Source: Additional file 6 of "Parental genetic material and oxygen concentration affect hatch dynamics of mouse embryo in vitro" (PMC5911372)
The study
The authors culture mouse (B6C3F1) preimplantation embryos in vitro, either fertilized or parthenogenetic (eggs activated chemically, without sperm), and ask what influences hatching, the escape of the blastocyst from the zona pellucida, its glycoprotein shell. Factors examined are oxygen concentration, parental genetic material and the integrity of the zona.

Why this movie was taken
It is one of a set of hypotonic tests on embryos with different zonae. Here, a hole of about 5 µm was made in the zona of mature eggs with a blunt-ended pipette on a Piezo micromanipulator, to resemble the opening left by a sperm. The eggs were then activated and cultured for 48 h in 20% O2. The embryos were moved directly into a 20 µl droplet of pure water under mineral oil and filmed immediately on a Zeiss inverted microscope. No fluorescent marker is described; the image is greyscale. Single panel, several embryos in view; the first and last frames are very dark. The hole is not labelled. Frame interval, duration and scale are not given.

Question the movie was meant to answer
How do embryos with a drilled zona respond to pure water?

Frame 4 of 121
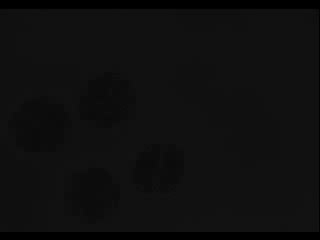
Four parthenogenetic mouse embryos lie in pure water, each a cluster of blastomeres inside a zona pellucida, the elastic glycoprotein shell laid down around the growing oocyte. After 48 h of culture they should be at about the four- to eight-cell stage, before compaction and before a blastocyst cavity could press on the shell. The zona lets water and small solutes through, so the osmotic barrier is the plasma membrane of each blastomere. In pure water the cells' own solutes draw water in, through the lipid bilayer and probably aquaporins, faster than the cells can shed ions to compensate. Swelling blastomeres should first fill the perivitelline space and then load the zona from within, a crude stand-in for blastocyst expansion. The test is whether the drilled hole of about 5 µm, mimicking a sperm's entry point, becomes a weak spot through which cells bulge, or whether the zona stretches or the membranes burst first.

For now the embryos appear as four separate, compact, roughly round bodies, one with a paler cleft that probably separates blastomeres. None shows an obvious protrusion, but in this dim, coarse frame neither zona nor hole can be resolved, so early swelling may already be under way.

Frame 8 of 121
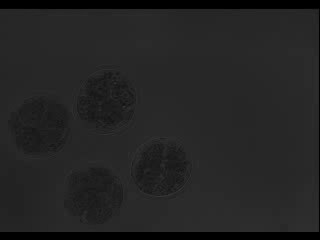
The blastomeres are still contained and apparently intact, and the zona has not visibly given way. The movie has simply brightened enough to show the structures, and the embryos take up about the same area as before, so I see no measurable swelling over this interval.

In the embryo nearest the centre, the zona now shows as a thin, continuous-looking rim. Its blastomeres press close to it on one side but leave a narrow crescent of perivitelline space on the other. Slack therefore remains there, and the shell is probably not yet under full load from within. A pale cleft still separates its cells, so swelling has not flattened them completely against each other. Dark, granular cytoplasm fits membranes that still hold their contents, since lysed cells would turn pale.

No cell protrudes from any embryo. The drilled hole cannot be identified, and the two blurrier embryos probably lie out of focus, so a small early bulge there could be missed.

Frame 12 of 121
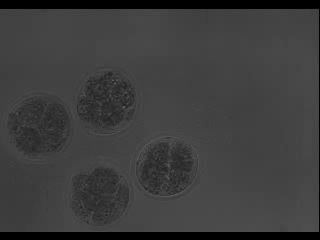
The blastomeres are still intact and inside their zonae, with no swelling I can separate from the brightening image. In the best-focused embryo the zona's diameter is almost unchanged. Its cells stay dark and granular, and a pale cleft still divides them, so their membranes are probably still holding their contents. Water must be entering down the steep osmotic gradient, but the early volume gain is probably taken up by unfolding surface membrane and remaining perivitelline space. Crescents of that space persist in this embryo and the uppermost one, so the blastomeres are not yet pressing on the zona all round.

A fainter contour now runs outside the bright rim, which suggests that the rim I called the zona is its inner surface and the shell itself is the band between the two. No cell bulges through it, and the hole remains unidentified. The two lower embryos shift slightly sideways together, which fits drift in the droplet rather than expansion.

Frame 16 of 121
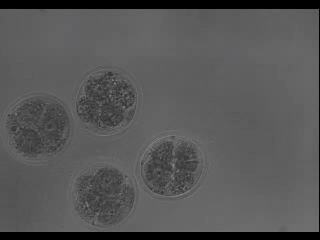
The blastomeres are probably taking up water slowly, but their membranes and zonae still hold. The two sharpest embryos have gained about 2% in inner zona diameter at most, which is within my reading error, so zona stretch is not yet established. In the embryo nearest the centre, borders now separate roughly four dark, granular blastomeres, and a rounder, smoother patch in one is probably its nucleus. The embryo farthest to the side shows a branching border between at least three cells. These borders emerge mainly as the image brightens, so they do not show cells separating.

The pale margin I called perivitelline space now looks faintly textured in the sharpest embryos, so that reading was too firm: it could instead be swollen, organelle-poor cytoplasm already against the zona. If so, little slack remains. The clearer double contour supports the zona being the band between them. No cell protrudes, and the lower pair drifts sideways again.

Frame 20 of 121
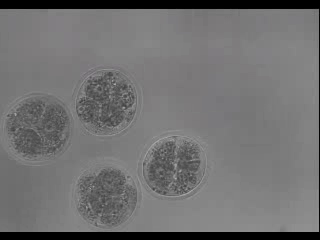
The blastomeres still hold their contents against the water entering them, and neither the membranes nor the zonae have failed. The inner zona of the embryo nearest the centre is at most about 1% wider, and the uppermost is unchanged, so stretching is still not established.

Nuclei now show more clearly: the uppermost embryo has round outlines in about three blastomeres, some with a central spot that is probably a nucleolus precursor. Nuclear envelopes therefore appear intact. The nuclei may also be swelling as the cytoplasm dilutes, but brighter illumination alone could reveal them.

Fine granules are now visible in the pale margin of the uppermost embryo. This favours swollen, organelle-poor cytoplasm over empty perivitelline space, although I cannot trace the plasma membrane there. The cytoplasm pales only along with the background, so it gives no evidence of lysis. No cell protrudes, the drilled hole stays unidentified, and the lower pair again drifts together.

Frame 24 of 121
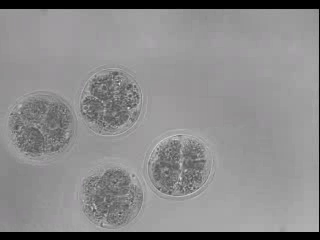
Water uptake may just be reaching a weak point: in the embryo farthest to the side, a small bright, clear spot appears at the edge of the granular cytoplasm, just inside the zona, where none was evident at the start of the interval. It is only about a sixteenth of the shell's inner width, so it could be the first clear bleb of a swelling blastomere, a polar body coming into view or a refractile granule.

The shells themselves show no secure stretch. The uppermost embryo's inner zona gains about 1%, and the embryo nearest the centre does not widen beyond reading error, although its pale zone between granular cytoplasm and shell is easier to see as the picture brightens. That margin could be organelle-poor cortex diluted by water while mitochondria and vesicles stay massed around the nucleus, but I still cannot trace the plasma membrane, so a fluid-filled gap remains possible. The dark cytoplasm and cell borders persist, which argues against lysis.

In the lowest embryo, a small round body in a clear pocket beside the zona is probably a polar body or fragment, so some extracellular space remains. All four embryos drift together, and the drilled hole remains unidentified.

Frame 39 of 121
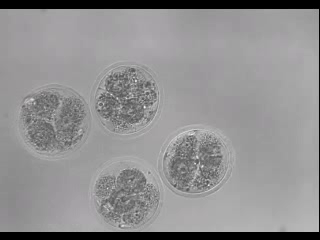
A swelling blastomere in the embryo farthest to the side pushes out a clear bleb and then loses it. The bright spot at its edge grows steadily into a round, almost granule-free body that overlaps the zona, reaching about a fifth of the shell's inner width around frame 34. By frame 39 only a flattened bright patch is left, while the shell around it keeps its focus. A polar body would not inflate like this, so water-driven growth of a membrane bleb, probably at the drilled hole, fits better. Its loss could be a burst, drainage back into the cell or a tilt out of the focal plane; no granule cloud marks a burst.

A second bright, clear body starts to appear over the cells of the lowest embryo.

The other two embryos load their shells instead: their inner zonae widen by roughly 4%, and the pale margin around their granular cytoplasm broadens. In the uppermost embryo a thin line runs from a cell-cell border across this margin to the zona. It is probably apposed plasma membranes, which suggests that the margin is dilute, organelle-poor cytoplasm already reaching the shell, with organelles held around the nucleus, perhaps by cytoskeleton. No zona visibly ruptures, and the granular cytoplasm gives no sign of lysis.

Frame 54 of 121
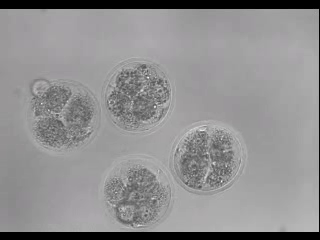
Blastomeres keep forcing blebs out at the same site rather than making one steady escape. In the embryo farthest to the side, a clear body reappears near frame 42, shrinks to a bright patch by 44, then regrows from about frame 47 into a smooth, round protrusion through the zona about a quarter of the embryo's diameter. Repeated growth and loss at one spot fits a fixed outlet, probably the drilled hole, with the bleb draining, bursting or tipping out of focus between rounds. The protrusion is several times wider than a 5 µm opening should be, so a narrow neck probably passes through the hole and balloons outside. Its near lack of granules suggests a plasma membrane bleb filled with dilute cytosol while organelles stay behind. Its intact outline argues against lysis now, and the shell neither tears visibly nor collapses.

In the lowest embryo, the clear body enlarges to about a third of the shell's inner width and gains a dark rim over the cells, probably a second bleb leaving through a hole that faces along the optical axis.

The other two embryos show no escape. Their inner zonae widen only slightly further, by 1–2%, in line with continued loading of the shell, so their holes may be blocked, hidden or not yet loaded enough.

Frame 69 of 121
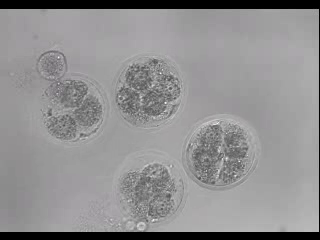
Swelling has now outrun the membrane in the lowest embryo: its clear, dark-rimmed bleb vanishes between frames 57 and 59, and granules appear outside the zona and spread over the following frames. The bleb's plasma membrane probably burst, spilling cytosol and organelles. The other cells keep their outlines, and the clear space between them and the shell, present before the burst, simply remains. From about frame 64, one and then two small clear balls appear at the shell's edge near the spill, probably new blebs or resealed membrane, so some membrane there can still swell.

In the embryo farthest to the side, the bleb holds until about frame 62, then is abruptly replaced by a body outside the zona about 40% of the embryo's diameter, smooth at first and then granular and sharply rimmed. A gap opens among the cells inside, and granules scatter nearby. Probably much of one blastomere was squeezed through the hole, organelles following the cytosol; the scattered granules suggest that some membrane also ruptured.

Both zonae stay round without a visible tear, so escape through the drilled holes remains likely. The other two embryos still contain their blastomeres, and their inner zonae widen by another 2–3%, so the shell is still taking up load where nothing has vented.

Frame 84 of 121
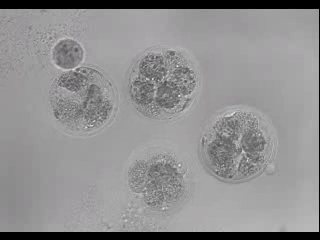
A third embryo, the one with the long cleft, is now probably starting to push a blastomere through its hole. A small, clear, granule-free bleb appears on its zona at frame 84, about an eighth of the embryo's width, and was not evident shortly before. Over the same short step the straight cleft becomes branched and the granular masses inside shift, as if cytoplasm were flowing toward a newly opened outlet, although refocusing may add to this. Its shell had kept widening, to roughly 10% more than near the start, so this embryo loaded its zona longest before giving way.

The body outside the embryo farthest to the side holds its shape and is perhaps 10% wider, consistent with a sealed membrane still taking up water. Inside, the gap widens and the organelle masses draw into wedges, while granules spread outside from an earlier or continuing leak.

In the lowest embryo, a small clear bleb shows over the cells at frames 72–74 and is gone by 76, with granules still lying outside, so it probably burst or drained like the first. The embryo then goes out of focus and its cell borders blur. The uppermost embryo still contains its blastomeres, its shell now widening little or not at all, and no zona visibly tears.

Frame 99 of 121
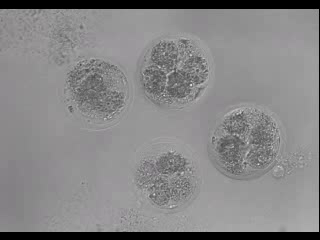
The body outside the embryo farthest to the side has now burst: it holds its sharp outline for most of the interval, barely growing, then vanishes between frames 94 and 96 and leaves a cloud of granules. That fits a membrane-enclosed bag that kept taking up water until its folds were spent, since bilayers generally tolerate only a few per cent of stretch. Outside the zona it had no shell to share the load.

Earlier in the interval, the wedges and gap inside this embryo merged into one diffuse granular mass with blurred cell borders, leaving clear space under one side of a still-round zona. Some remaining blastomeres have probably lysed too, though focus contributes.

The third embryo's bleb is confirmed as an escape site, because granules stream out beside it almost at once. As they do, the cytoplasm on that side turns finer-grained and spreads toward the shell, so a cell there may have ruptured. The small bleb persists, so the leak probably comes from a neighbouring rupture or the neck. The uppermost embryo keeps distinct, contained blastomeres. In the lowest, about four granular masses with clear borders come back into view as it refocuses, so its earlier blurring was not lysis.

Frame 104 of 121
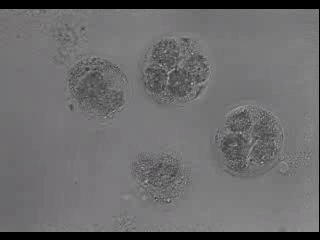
The lowest embryo's remaining blastomeres may have lysed inside their shell, but this is not secure. Its four or so granular masses stay distinct at first, then between frames 101 and 102 their borders and clefts vanish and one diffuse granular mass of about the same extent remains. If plasma membranes failed, cytosol would leak out through the porous zona, while organelles too large for its pores would mostly stay behind. In the companion recording of undrilled parthenogenetic embryos, cells lose their borders in much this way while the shell stays closed, so the process is plausible here. However, this embryo's borders blurred once before, around frames 79–84, and returned with focus, and its zona disappears at the same step as the darkening image coarsens. Another loss of focus and fine detail explains the change equally well.

The third embryo still contains its granular masses, and its small bleb persists, fainter. Its cleft looks longer and straighter, perhaps from shifting cells or refocusing. The uppermost embryo keeps its blastomeres contained, with no bleb or measurable widening. Granule clouds thin out, probably through dispersal as well as dimming.

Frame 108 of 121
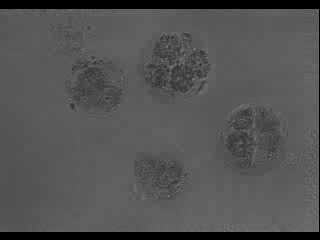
The embryos show no new escape or burst, and further change inside them can no longer be judged well. The embryo farthest to the side still holds a diffuse granular mass with no cell borders, which fits lysed blastomeres whose organelles stay inside the shell, with no membrane left to sustain osmotic swelling. The lowest embryo looks similar, but its borders disappeared as the picture coarsened, so intact, blurred cells are not excluded.

In the third embryo, the two granular masses beside the bleb look paler and smoother than the two across the cleft. The smoothing has straight, blocky limits and arrives with the dimming, so it reflects compression rather than cytosol leaking from those cells. The cleft and the dark masses on its far side remain in place, and the bleb is faint but still outside.

The uppermost embryo keeps distinct, granular blastomeres and shows no bleb. Its membranes are probably intact, with the zona sharing the load, although its drilled hole remains unseen. Fading zonae here reflect the darkening picture, not dissolution.

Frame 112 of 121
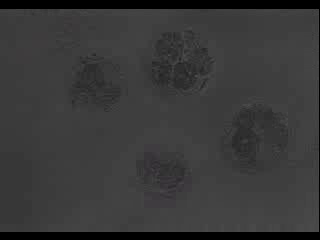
The embryos show no new escape, burst or loss of volume that can be trusted in this interval. In the third embryo, the lower part of the cleft on the bleb side gives way to a pale patch, which could suggest a leaking blastomere. But the patch has straight, square edges that match the coarse blocks of the darkening picture, and by the end similar flat blocks cover much of every embryo, so it does not report a gap between cells. Whether the blastomeres beside the outlet have lysed since granules streamed out there cannot be read from these frames.

A faint round body remains outside that side until about frame 111, consistent with the bleb persisting for as long as it can be seen. The embryo farthest to the side still shows a borderless mass, as expected after lysis. The uppermost embryo still contains distinct blastomeres and shows no bleb, so its membranes have probably held through the last readable frames.

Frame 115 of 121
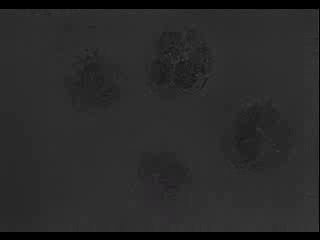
The embryos show no new escape, burst or swelling here; the picture is darkening as the movie ends, and the loss of granularity in the lowest embryo comes with that dimming, so it does not report further lysis. In the third embryo, the pale and dark patches follow the coarse blocks of the fading picture, so neither the paleness between its granular masses nor their smoothing can count as lost volume or leakage.

The uppermost embryo still shows borders between several granular blastomeres and no bleb, so its membranes have probably survived the same water that forced material out of the other three. Its zona may be bearing the load, with the hole blocked or too poorly placed for a cell to enter, but an unseen hole leaves this a guess. No shell visibly collapses, although the zonae are now barely resolvable.

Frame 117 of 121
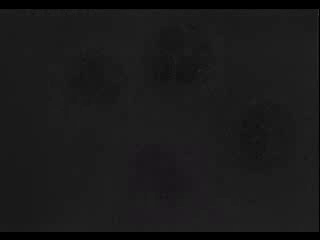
The embryos show no new escape, burst or swelling that I can read here. All four keep roughly the same position and extent while the picture fades, and the loss of cell borders, zonae and granules affects every embryo at once, so it reflects dimming and compression rather than lysis. The patchy dark masses in the uppermost embryo cannot be read as blastomeres separating, and its survival rests on the earlier, clearer frames. The third embryo's bleb can no longer be followed either.

On the clearer evidence, three of four embryos lost membrane or contents at a local outlet, without visible zona tearing, while organelles stayed within the shell of the embryo whose cells most probably lysed. That fits the drilled hole acting as a weak point, although no hole was ever seen directly. In the companion recording of undrilled embryos no cytoplasm comes out, which supports this reading. Because the recording fades out, it does not show whether the uppermost embryo would eventually have failed too.

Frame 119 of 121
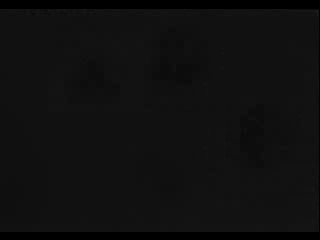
The embryos show no readable biological change here. All four lose detail together as the recording fades towards black, so neither the breakup of their outlines nor the near disappearance of the lowest embryo reports further lysis or loss of organelles. The lowest embryo was already low in contrast, so it would be expected to fade out first.

The dark remnants of the other three keep their places, but at this coarseness they cannot distinguish intact blastomeres from organelles left behind by lysed cells. The response to water therefore has to be judged in the clearer frames before the fade, with three embryos venting locally and the uppermost still intact when last clearly seen.

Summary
Water crosses the zona freely, and each blastomere's plasma membrane is the osmotic barrier. In pure water, cells swell and load the shell, and any opening becomes an outlet. No clock is given, so times are frame numbers. The zonae of the uppermost and long-clefted embryos widened gradually, by roughly 10% by about frame 79, mostly before any loss from them. In the embryo farthest to the side, a clear bleb grew from frame 23, was lost by 39, came and went near 42–44, then regrew from 47 to a quarter of the embryo's width; between 62 and 64 it gave way to a larger extruded body, about 40% of the embryo's diameter, which burst between 94 and 96. The lowest embryo's bleb grew from about 37 and burst by 59, spilling granules, and smaller clear bodies followed. The long-clefted embryo blebbed at 84 and leaked by 86. Cells inside the first embryo probably lysed (84–88); lysis in the lowest (101–102) is uncertain, because focus and picture quality fell too. The uppermost embryo stayed contained until the fade, after which nothing can be read.

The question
Embryos with a drilled zona swell, load the shell, then mostly vent locally: cytoplasm balloons out at one site, and the extruded material or its neighbours burst, while the zona stays round without a visible tear. Three of four embryos did this at different times; the uppermost did not before the picture faded. Frames 23–69 show repeated blebbing and escape most clearly, and 84–96 the third embryo and the burst of the extruded body. The hole is never seen, so its role is inferred from the narrow, localized exits. Companion recordings support it: undrilled parthenogenetic embryos released no cytoplasm in pure water, though some lost their cell borders inside the closed shell, while fertilized embryos released cytoplasm early. With four embryos here and few in each comparison, the movie cannot show how reliably a 5 µm hole acts as an outlet.

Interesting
1. Blebs at one site grew and disappeared more than once before the large escape (frames 23–62), and early blebs were almost granule-free. The outlet may be narrow enough to filter cytosol from organelles and let blebs drain or burst in turn. Sure of the repetition, less of how each bleb was lost. Test: label membrane and mitochondria, film in several focal planes and vary hole size.

2. The two embryos that had not yet vented by frame 69 had stretched their shells by about 9–10%, whereas I could not establish as much stretch in the two that vented earlier. Early venting may keep the shell from loading; no recoil at a burst was securely measured. Tentative, because focus blurs the edges. Test: track zona diameter in drilled and undrilled embryos side by side.

3. Timing was uneven: blebbing began near frames 23, 37 and 84 in three embryos and never in the fourth. Hole position relative to a blastomere, a blocked hole or differing permeability could explain this. Sure of the timing, unsure of the cause. Test: label the hole, add a membrane-impermeant dye and record which cell enters it.

